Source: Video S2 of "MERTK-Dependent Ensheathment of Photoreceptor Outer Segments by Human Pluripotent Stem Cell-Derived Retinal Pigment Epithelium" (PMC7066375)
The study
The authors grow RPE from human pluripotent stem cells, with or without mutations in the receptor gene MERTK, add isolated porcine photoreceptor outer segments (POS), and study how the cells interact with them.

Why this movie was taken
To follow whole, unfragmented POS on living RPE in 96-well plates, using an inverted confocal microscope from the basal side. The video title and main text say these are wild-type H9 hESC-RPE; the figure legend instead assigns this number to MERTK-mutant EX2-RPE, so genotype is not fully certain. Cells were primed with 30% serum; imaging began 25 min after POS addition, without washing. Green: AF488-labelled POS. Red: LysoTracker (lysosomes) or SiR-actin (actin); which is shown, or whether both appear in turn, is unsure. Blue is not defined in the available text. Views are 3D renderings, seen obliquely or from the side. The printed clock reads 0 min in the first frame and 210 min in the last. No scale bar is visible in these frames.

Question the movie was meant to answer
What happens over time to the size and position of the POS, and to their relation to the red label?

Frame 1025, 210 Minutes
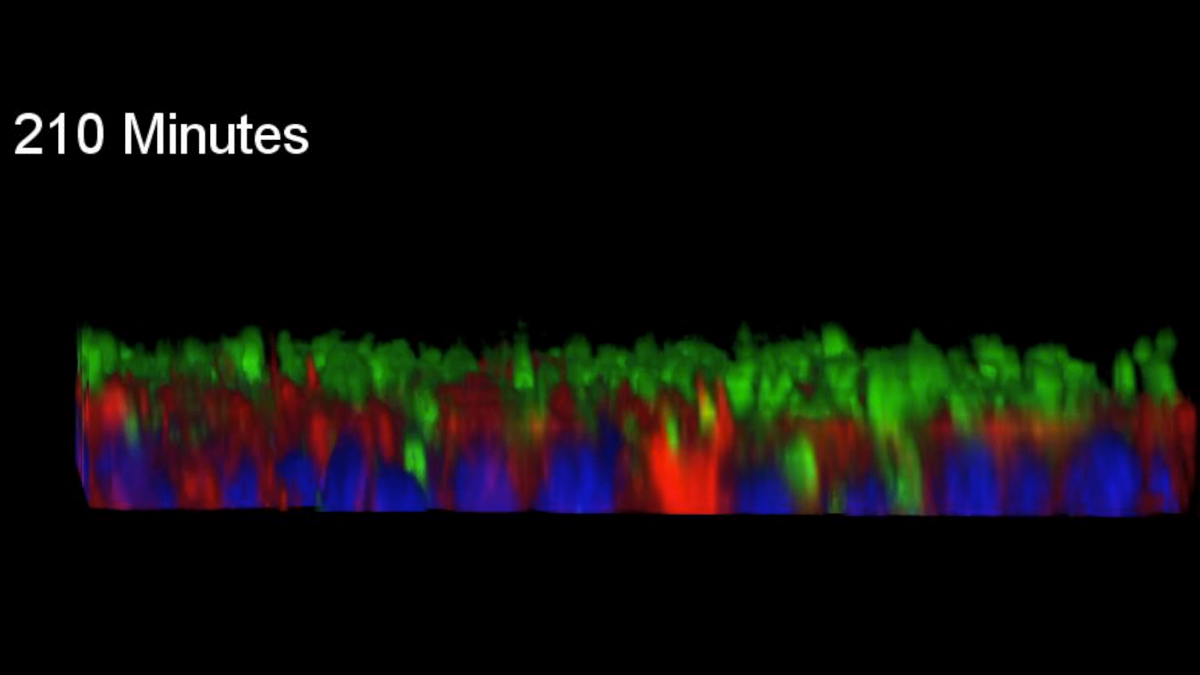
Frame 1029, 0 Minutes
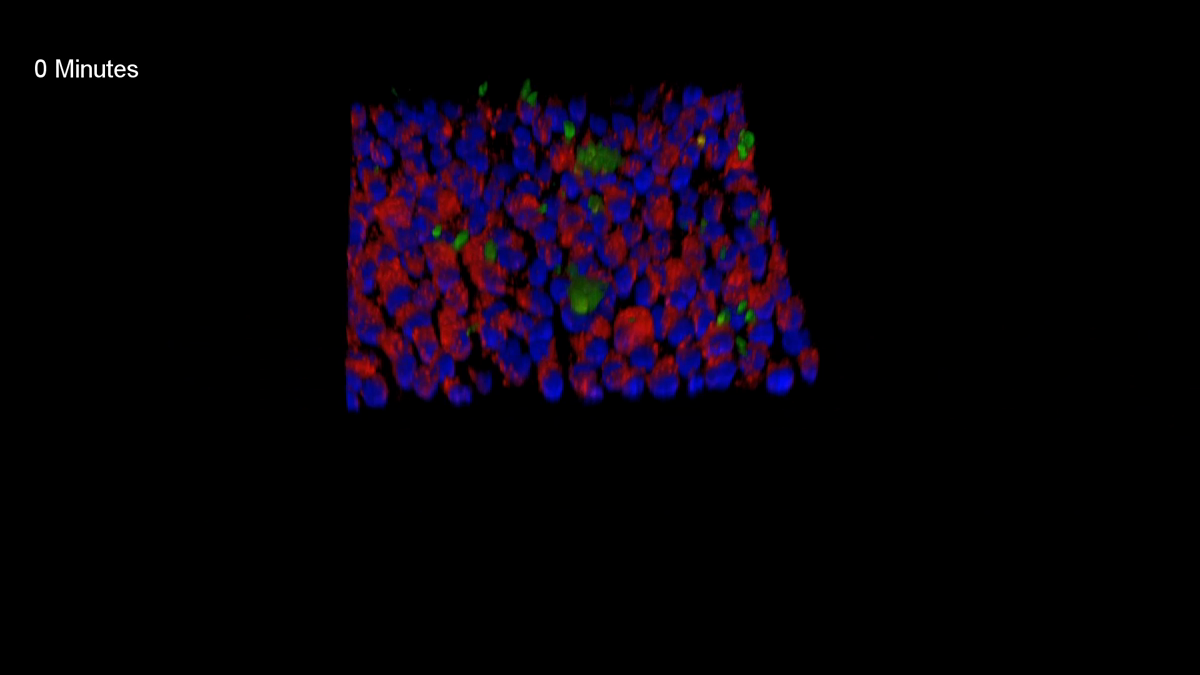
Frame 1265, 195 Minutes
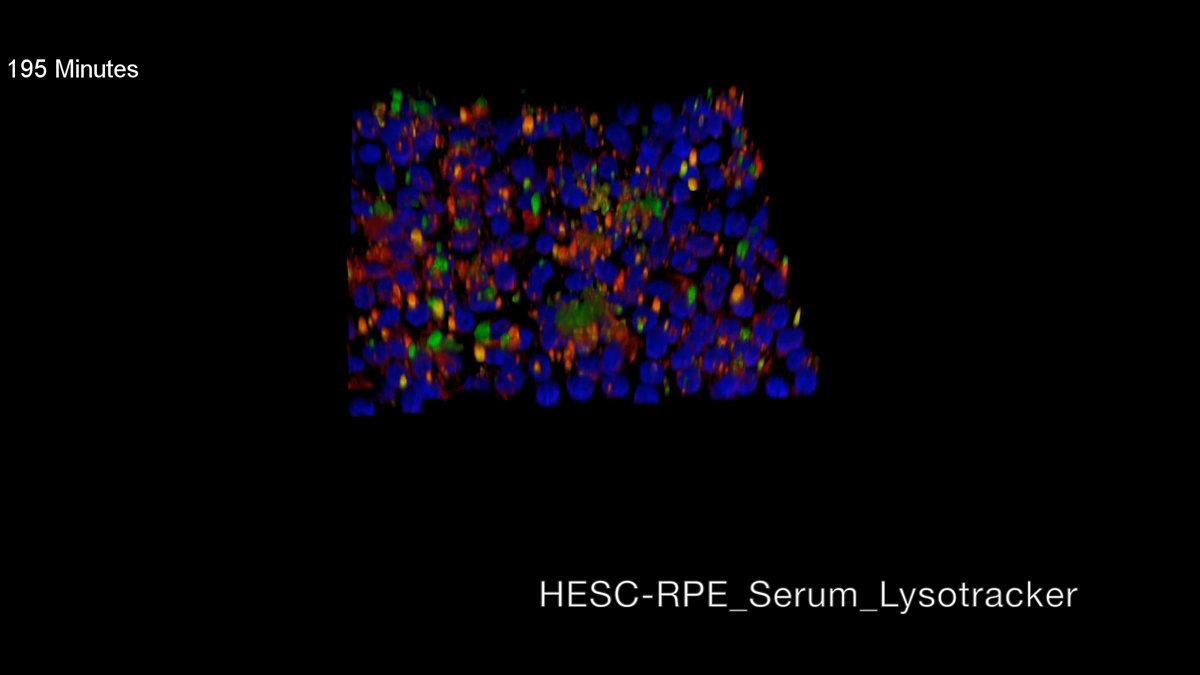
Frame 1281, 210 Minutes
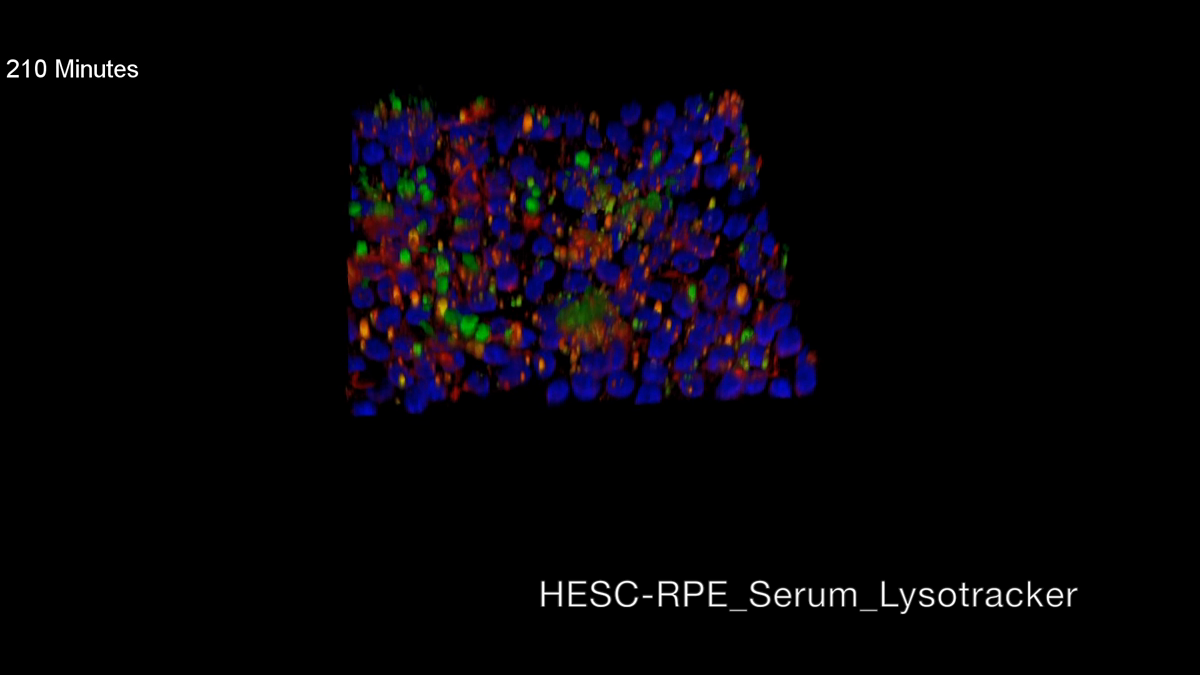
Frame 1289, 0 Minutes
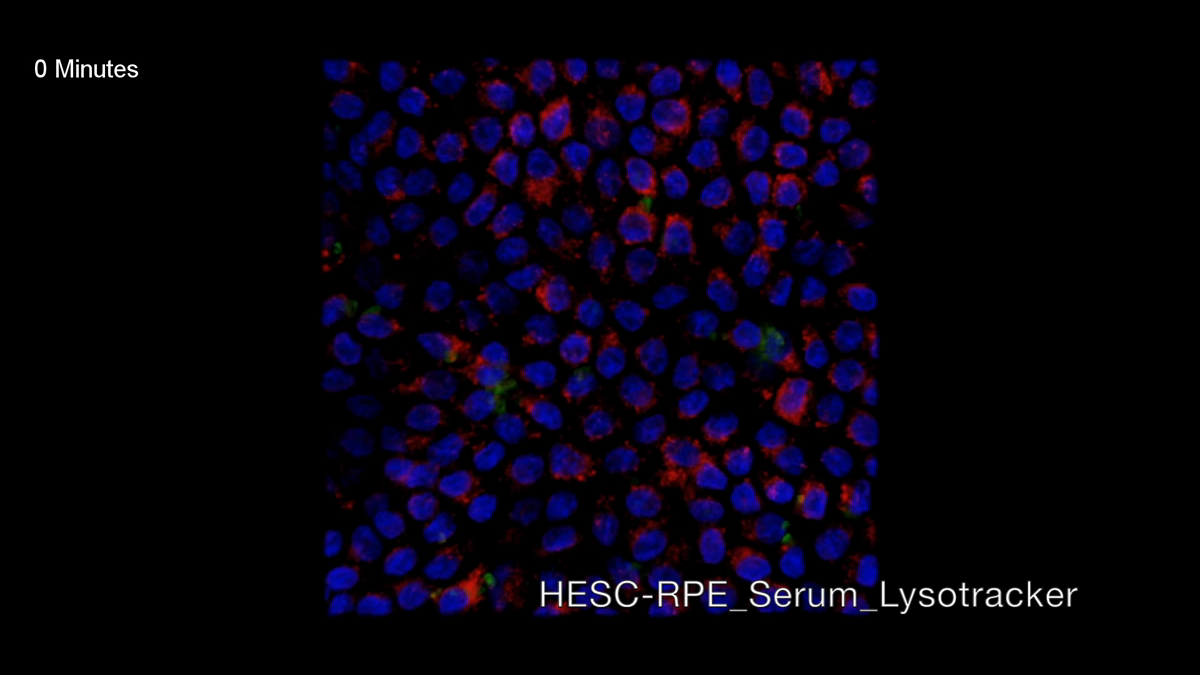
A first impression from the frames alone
Several neighbouring cells appear to take apart one nucleus-sized body piecemeal, while a similar body nearby persists. Seen: double-labelled granules gather beside the farther diffuse AF488 body, which shrinks by about 95 minutes and is indistinct by about 160, leaving granules around several nuclei. The nearer body persists to 210 with granules along one side. The side view shows a hazy body above the sheet with double-labelled pieces beneath it. Known: macrophages can digest oversized aggregates in acidified external compartments before ingesting them. Inference: the RPE may share a target too large for one cell by nibbling or contact-zone digestion. The different fates suggest that the two bodies differ in composition, such as a POS clump versus cell debris.

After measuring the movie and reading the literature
Granules gather around two large lumps on cells
On one sheet of human retinal support cells, two hazy labelled lumps each became ringed within an hour by small lysosome-positive granules lying beside several cells, and one lump vanished while the other shrank, but whether the granules are pieces of the lumps could not be proved.

The deciding test cannot be run: no granule can be followed from either lump, because images are five minutes apart and rendered, cells were not washed, and this well has no membrane label. What follows rests on one well and two lumps.

Retinal pigment epithelium ingests small pieces of photoreceptor outer segment. Here two hazy green lumps, larger than most particles around them, rest on the wild-type sheet from the first frame. The near one contains more red than other particles above the sheet (ratio about 0.4 against 0.18 falling to 0.01). The preparation came from shaken retina, and the same cell system elsewhere is reported to hold big clumps before sonication. Clump or debris is my inference.

Double-labelled granules gathered at two of two lumps: 13 and 11 at 62 minutes, where random windows never exceeded 4, over 7 and 4 nearest-nucleus territories, where random windows never exceeded 3. One of two lumps disappeared: 697 px at 1 minute, 60 at 61. The other doubled by 21 minutes, then halved, ending near its starting area. The first reader's contrast is therefore one of degree; the taller second lump may simply be larger, as both start with the same colour.

Early granules were redder than those elsewhere, which fits descent from red-containing lumps, but could equally mean more lysosomal dye. The difference was gone by 82 minutes and failed for the far lump at the strictest threshold.

Several measurements speak against descent. Green around the far lump doubled as it vanished, and clumps were arriving. Most new granules first appeared 33-58 px from its centre and then stayed put. Of ten ordinary green spots, nine had 0-3 granules nearby, but one had seven. By 124 minutes the territory counts no longer exceeded the random maximum. External acid digestion has no support: above the sheet the near lump's colour showed no sustained rise.

MERTK-mutant cells keep bright clumps with almost no double label, but carry no comparable hazy lump, so they do not test this claim. The other two movies lack a lysosome label.

The source paper describes and scores fragmentation per outer segment (Figures 6, S7) and shows a hazy lump in Figure 7C unmarked. Macrophages around dead adipocytes are the nearest precedent for many phagocytes on one object. What remains is a plausible, unproven new case: neighbouring RPE cells feeding from one target. A pulse of labelled clumps, a wash, and mosaic membrane labelling would decide.

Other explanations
1. Granules come mainly from separate POS that landed locally: about 30%. For: green doubles locally and clumps arrive; granules first appear away from the centre; one ordinary spot has 7. Against: 9 of 10 ordinary spots have 0-3, early granules are redder.
2. The far body detached or spread, granules incidental: about 10%. For: 5-min sampling. Against: it fades over about 40 min while sinking toward the sheet in the side view.
3. A dying cell or cell debris cleared by neighbours: about 10% as identity, compatible with the main account. For: size and red content. Against: already AF488-labelled at the start; median blue about 4 in the near body above the sheet, 7 in the far one in oblique view. Blue material beneath the near body from 20-40 min is unidentified and counts neither way.
4. External acid digestion: no support. Near-body R/G shows no sustained rise above the sheet; the oblique-view rise from 0.40 to 0.6 favours it but includes overlying granules. A thin contact zone is untested.
5. Different composition explains the different fates: not needed, not excluded. R/G 0.39 and 0.38 at 1 min; the near body is taller and doubled by 21 min.
6. Rendering artefact: unlikely. Both bodies and rings show in oblique, basal and side renderings, but these share one dataset.

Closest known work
Nearest: PMC7066375 (source, opened): same cells, target type, fragment-then-ingest sequence and lysosome co-localization. Left as new: only the local ring of granules over several nuclear territories around 2 large bodies.
PMC4878183 (opened by keyword passages): macrophages form crown-like structures around dead adipocytes, acidify the contact and take up pieces. Same: many phagocytes on one oversized object. Differs: cell type, and demonstrated extracellular digestion.
PMC11662155 (opened by keyword passages): review proposing RPE 'nibbling' of POS tips; no shared target in passages read.
PMC7724476 (opened by keyword passages): 'big and small POS clumps' before sonication; supports a clump identity; clump breakdown not followed in passages read.
PMC2635847 (opened by keyword passages): hESC-RPE ingest porcine POS; clumps separated by more than 5 um counted as separate entities.
PMC4813320, PMC8585483, PMC10820749: search abstracts only, not opened.

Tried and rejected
Tracing granules back by nearest earlier position: most new ones appear 33-58 px from the centre, no outward travel shown. Mass balance: fails, green doubles locally. Acidification of the body: no sustained rise above the sheet; oblique rise confounded. Composition contrast: equal R/G at 1 min. Far-body side-view trace after about 61 min picks neighbouring POS, not used. Granule colour: gone by 82 min, lost for the far body at the strictest threshold at 62 min. Late territory counts: no longer above the random maximum at 124 min. Uniqueness: 1 of 10 ordinary green spots had 7 granules. My earlier statement that the far body fades from its lower edge was visual only and is withdrawn.

